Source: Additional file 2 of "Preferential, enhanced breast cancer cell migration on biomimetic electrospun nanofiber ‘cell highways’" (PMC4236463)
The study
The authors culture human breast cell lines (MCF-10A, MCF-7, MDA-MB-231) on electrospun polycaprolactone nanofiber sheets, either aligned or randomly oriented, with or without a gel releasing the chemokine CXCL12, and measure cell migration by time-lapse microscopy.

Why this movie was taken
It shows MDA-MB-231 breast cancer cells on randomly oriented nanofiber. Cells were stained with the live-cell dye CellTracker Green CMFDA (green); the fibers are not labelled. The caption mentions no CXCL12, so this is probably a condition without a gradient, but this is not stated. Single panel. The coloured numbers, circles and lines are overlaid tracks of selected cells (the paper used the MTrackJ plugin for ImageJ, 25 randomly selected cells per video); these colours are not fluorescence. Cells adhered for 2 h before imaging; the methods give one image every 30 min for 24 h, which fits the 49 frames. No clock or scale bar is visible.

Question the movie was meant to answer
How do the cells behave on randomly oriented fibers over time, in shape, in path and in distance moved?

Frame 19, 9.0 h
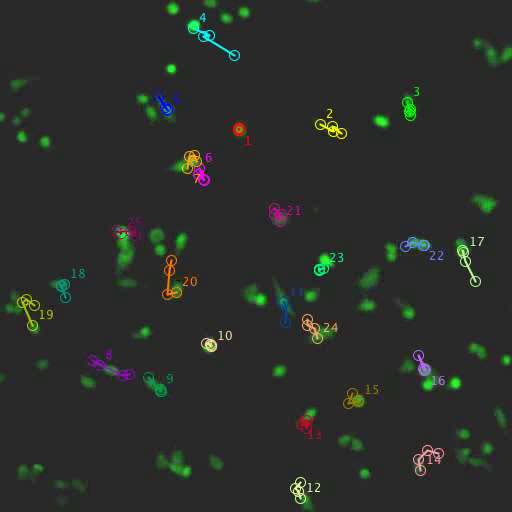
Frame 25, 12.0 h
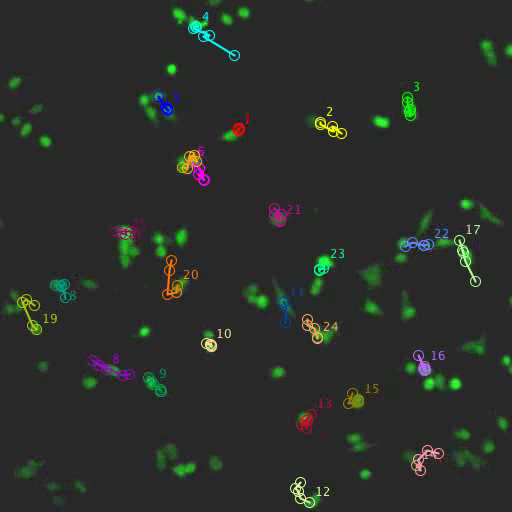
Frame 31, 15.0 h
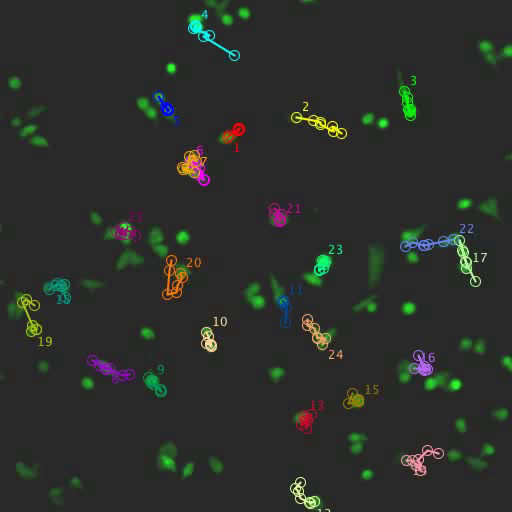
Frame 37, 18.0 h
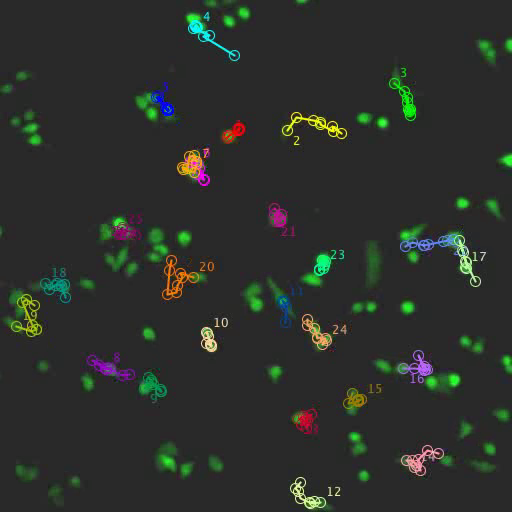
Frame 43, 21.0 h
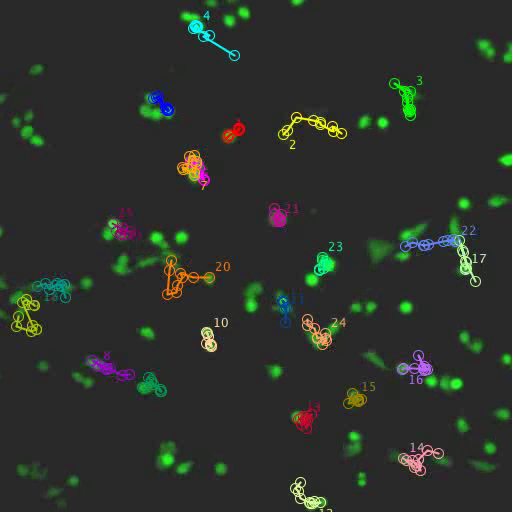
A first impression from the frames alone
A presumed sister pair repeatedly parts and comes back together over about 16 h. Seen: one body at 7.5 h is two-lobed by 8 h. It spreads as a joined mass around 11.5-13 h, parts by 15 h, is most widely spaced around 19-20.5 h, is back in contact by 21.5 h and remains so at 24 h. The background gives no reason for sisters to stay together in a line with little E-cadherin. Inference: the reunion may reflect a shared fiber segment that confines both cells, residual adhesion by other cadherins, a persistent bridge, or mutual attraction.

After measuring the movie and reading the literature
One sister pair parts and touches again
One breast cancer cell divides on a tangled fiber mat and its two presumed daughters part and touch again twice within 16 hours, but 3 to 6 of 20 neighbouring pairs not known to be sisters also parted and returned, so no special attraction is needed.

Not testable here: adhesion, a midbody bridge and fiber guidance, since none is labelled or perturbed. What can be tested is whether a parting and returning sister pair is unusual, and it is not clearly so.

One rounded breast cancer cell divides at about 8 h. One intensity peak becomes two in a single frame, and the dye ends in near-equal halves summing to about the mother's total. The presumed daughters spread as one mass to 14.5 h, show a gap at 15-17 h, approach at 17.5-18.5 h, are widest (20.5 px, up to two cell diameters) at 19-20.5 h, and overlap from 21.5 h to the end. The first return is weak, closing the gap only partly while the whole movie brightens; the second is clear. There is no drift or saturation. Dim processes fall below the display floor, so a gap does not prove lost contact.

Low movement is the simplest account. The median net shift in 6 h is 4 px; from 15 to 20.5 h one daughter hardly moved and the other went 7-9 px out and back. Of 30 touching pairs not known to be sisters, 20 widened and 3 to 6 returned. By eye, 3 of 6 presumed sister pairs returned, one never visibly disconnected; with an equal automatic rule, 1 to 2 of 9 track pairs at sister sites did. There is no demonstrable sister excess.

Some measurements go the other way. Re-paired distant cells widened and returned in only about 10% of draws, and were close for the whole last 3 h in 12%, so this pair sits in a tail, although it was chosen for its look. On aligned fibers, where cells step twice as far per frame, 5 to 7 of 22 non-sister pairs also returned, and 1 clear sister pair did. Returning is therefore not clearly tied to low motility. A bridge is a real rival, because another pair keeps a visible link while it widens.

The paper does not discuss sister pairs in the passages found. It does report that anchoring to many fibers prevents net migration and plots short distances on random fiber. In muscle satellite cells, sisters part and reassociate and strangers associate nearly as much (PMC3157006). What remains new is one pair in another cell type and substrate: real, ordinary, and of low interest unless many divisions show more re-contact than matched strangers.

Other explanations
1. Sister bias through residual adhesion, about 13%. For: 3 of 6 sisters return by eye; final overlap lasts at least 2.5 h. Against: equal automatic rule gives 1-2 of 9; PMC2656544 says the line lacks classical cadherins. No adhesion marker, untested. 2. Persistent bridge or retraction fiber, about 12%. For: another pair at (483,48) keeps a visible link while widening (frames 16-20), then compacts; bridging signal at 21 h in the index pair. Against: gap signal falls to 0.00-0.03 of peak in frames 34, 35, 39 and 42, but a thin bridge would be invisible. 3. Shared fiber confining both, about 8%. Fibers unlabelled, untestable; it can act together with the best explanation. 4. Not sisters, or a clipping gap, about 2%. Against: near-equal dye halves, second gap in bright frames.

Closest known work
PMC3157006 (opened) is nearest: muscle satellite cells on myofibers, time-lapse; daughters often remain associated or reassociate after a brief separation, unrelated cells also associate, with only a slight preference for sisters. Same: sisters part and return, strangers do so too. What is left as new: only the cell type and substrate (breast cancer cells on PCL fibers), in one pair. PMC5702049 (opened): in intestinal organoids about 70% of sisters stay neighbours, 30% separate; an epithelium. PMC11699613 (opened by keyword): breast lines on electrospun fibers, no sister analysis in the passages seen. PMC2656544 (opened by keyword): MDA-MB-231 described as lacking classical cadherins. PMC4236463: source.

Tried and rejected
Drift, repeated frames and saturation as the cause: excluded. Brightness dip as the sole cause of the gaps: rejected for the second gap only. Automated division detector: 16 hits in main, many false because overlay graphics were inpainted or cells are dim; only hits that looked like round-to-two in strips were kept, plus (378,120), which was added by eye and is the least certain. Automatic tracks lose cells on merging, so returns are a range, and the index pair's own track ends at frame 43. File 4 detections were dominated by noise along the top edge and not used. Ten literature searches found no study of MDA-MB-231 sister re-contact; a limited search of open papers.

